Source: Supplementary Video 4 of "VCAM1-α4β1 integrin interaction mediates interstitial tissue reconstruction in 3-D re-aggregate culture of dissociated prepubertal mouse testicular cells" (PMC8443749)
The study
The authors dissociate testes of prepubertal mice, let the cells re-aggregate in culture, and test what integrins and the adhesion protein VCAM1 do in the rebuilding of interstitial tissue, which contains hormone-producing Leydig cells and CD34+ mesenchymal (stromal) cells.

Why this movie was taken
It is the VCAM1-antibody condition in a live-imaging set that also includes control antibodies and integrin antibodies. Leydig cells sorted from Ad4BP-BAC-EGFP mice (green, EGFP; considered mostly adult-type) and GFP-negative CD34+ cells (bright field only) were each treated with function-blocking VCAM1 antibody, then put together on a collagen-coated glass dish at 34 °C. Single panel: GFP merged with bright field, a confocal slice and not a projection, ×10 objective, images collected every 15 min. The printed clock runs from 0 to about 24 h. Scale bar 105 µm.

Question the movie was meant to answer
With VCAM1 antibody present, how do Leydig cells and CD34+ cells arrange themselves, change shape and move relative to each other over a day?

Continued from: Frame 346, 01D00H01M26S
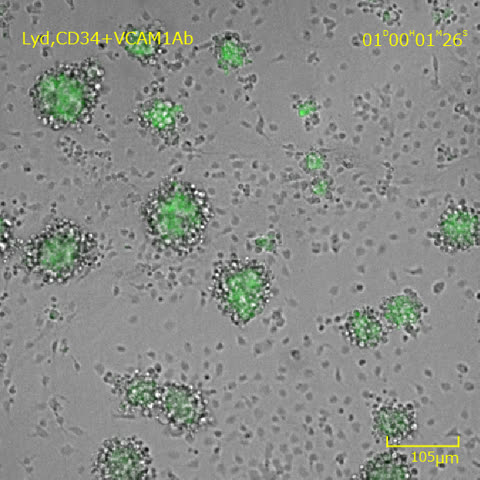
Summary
Tissue rebuilding depends on a balance between cell–cell adhesion, cell tension and grip on collagen. With VCAM1 antibody present, round Leydig and unlabelled cells began in ragged, patchily mixed clumps. From 30 min, clumps flexed, merged and split while their cells stayed round, and over the day their area fell by about half. Links that survive the antibody, probably cadherins, together with actomyosin tension would explain how masses compacted yet lost thin bridges. From about 6–8 h, EGFP-positive Leydig cells became increasingly central, inside unlabelled rims. The central cluster parted at about 10 h and its halves rounded separately. By 24 h, the larger aggregates were mostly compact Leydig cores within rims of round cells, and some touching neighbours kept separate cores. Meanwhile free unlabelled cells, probably CD34+, lengthened modestly from 1 h and lay in short rows by 3–6 h. Between about 7 and 14 h the rows came apart into single, flat, evenly spaced cells that barely moved, and no stromal network formed.

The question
With VCAM1 antibody, the two populations go from patchy mixtures (0 and 2 h 45 min) to Leydig cores with unlabelled rims (clear at 13 and 24 h). Clumps shift as units, whereas free cells move only about 2 µm in two hours and show no net approach to clumps. The control-antibody movie shows similar compaction, cores and rims, equally short free cells and no network, so none of these can be assigned to VCAM1. Two differences remain. Free unlabelled cells were less often in islands in the first hours here, and they later moved less (about 2 against 3–4 µm in two hours). Both fit published findings that VCAM1 antibody blocks re-aggregation of CD34+ cells and suppresses their movement toward and entry into Leydig-containing clumps (PMC9455925). However, average approach was not evident in the control field either, so that behaviour may belong to a minority of cells. Each condition is one field, the rim cells have no CD34 marker, and one slice may exaggerate sorting.

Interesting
First, large lobes fuse into one core, but a small two-ball clump stays double from about 7 to 24 h, although a two-lobed clump in the control fuses between about 10 and 16 h. Rim cells, collagen anchorage or lost VCAM1 links may block core contact. The failure is clear, its cause uncertain. Counting fusions across many fields, with three-dimensional imaging and non-adhesive dishes, would test this.

Second, unlabelled cells stay on the collagen when clumps withdraw, most clearly beneath the large mixed clump at 22–24 h. Their grip on collagen may outlast their links to the clump. I am moderately confident; dead cells or debris could also remain. Viability dye, focal-adhesion staining and block of collagen-binding integrins would help.

Third, the Leydig core forms with or without the antibody, so sorting may rely on cadherins or differences in tension. In stem-cell aggregates, more adhesive cells sort inside cells lacking E-cadherin (PMC3925315). The pattern is fairly secure in this plane, the mechanism here a guess. Cadherin staining and block, or mild myosin inhibition, checked in full three-dimensional stacks, would test it.

